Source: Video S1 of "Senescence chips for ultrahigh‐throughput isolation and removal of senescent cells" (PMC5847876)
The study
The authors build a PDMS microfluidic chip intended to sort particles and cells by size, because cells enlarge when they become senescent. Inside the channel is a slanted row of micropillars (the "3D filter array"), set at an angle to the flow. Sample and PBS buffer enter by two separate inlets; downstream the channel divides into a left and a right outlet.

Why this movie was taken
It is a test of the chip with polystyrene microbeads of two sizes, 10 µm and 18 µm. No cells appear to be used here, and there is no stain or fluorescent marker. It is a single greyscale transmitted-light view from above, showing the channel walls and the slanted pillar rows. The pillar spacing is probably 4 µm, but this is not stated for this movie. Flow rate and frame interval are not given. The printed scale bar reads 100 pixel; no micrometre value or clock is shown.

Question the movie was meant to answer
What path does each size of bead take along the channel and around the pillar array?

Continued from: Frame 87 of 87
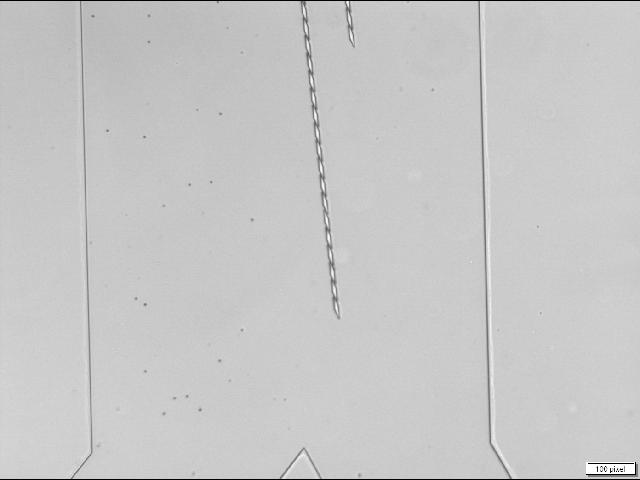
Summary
The chip sorts by size: slanted pillar rows probably block large particles and guide them sideways, and laminar flow then holds each population on its streamlines until the fork. Polystyrene beads stand in for cells, so the movie tests size without adhesion or deformation. No frame interval is given, so times are frame numbers.

Throughout frames 1-87, moving small beads, probably 10 µm, stay left of the long row and head toward the left outlet. Their numbers and spacing vary no more than random arrival would give, but their band creeps toward the array by about 5% of the channel width. Large beads, probably 18 µm, appear on the right, up to three at a time; no particle of intermediate size blurs the two classes. They touch the right face of the shorter row, or lie almost straight downstream of its tip, clear of the long row (frames 8, 66 and 72). One lies in the mouth of the right outlet in frame 34 and another in frame 55. Large beads are absent in frames 13-30 and 73-87, gaps too long for steady random supply. The visible pillars do not clog.

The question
The movie answers this partly. It clearly shows the final routes: moving small beads run left of the long row (frames 1, 33 and 87), while large beads run right of it, near one repeated line that bends rightward at the fork (frames 1, 8, 65 and 66) into the right outlet (frames 34 and 55). Frames 66 and 72 show one large bead against the shorter row and another downstream, supporting guidance and then release at the tip. Paths are assembled from different beads. Several large beads vanish from the upstream end of the view within one frame (frames 12-13, 51-52 and 69-70), and small beads share no common shift between frames, so flow usually outruns the recording and gives no reliable speed.

The movie does not show how the sizes part upstream. No small bead is seen crossing, so small beads may have passed through or around the rows, or never met them. Most outlet entries fall between frames, and purity was not measured. The study's companion movie of cells, a different sample and region, likewise shows large cells along the right face of a pillar row and small cells staying left, which supports guidance but shows no crossing of small cells either.

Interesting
1. Large beads probably slow against the pillars. Of 41 large-bead sightings, 12 fall along the short visible stretch of the shorter row, where even travel would put about 4 (frames 51, 53, 66, 67 and 69). Slow fluid beside a wall, and contact, could both cause this. Senescent cells could dwell longer, stick or squeeze through. Confidence is moderate for slowing, low for its cause; long retention is unlikely, since several had cleared by the next frame. High-speed tracking of beads, then of live cells with and without an anti-adhesive coating, would test it.

2. Apparent bead pairs stay left (frames 9 and 31). An elongated particle may align with flow and behave according to its narrow width, so the chip may not sort by total volume. Elongated cells or doublets could then be misrouted. Confidence is low; the pairs are barely resolved and were never seen meeting a pillar. Imaging defined doublets and rods upstream would test it.

3. The small-bead band fluctuates sideways and drifts slowly toward the array while sorting holds, suggesting a safety margin that a long run might use up. Inlet flow balance could set it. I am confident of the drift, but not its cause. Varying the sample-to-buffer ratio and counting both outlets over a longer run would test it.

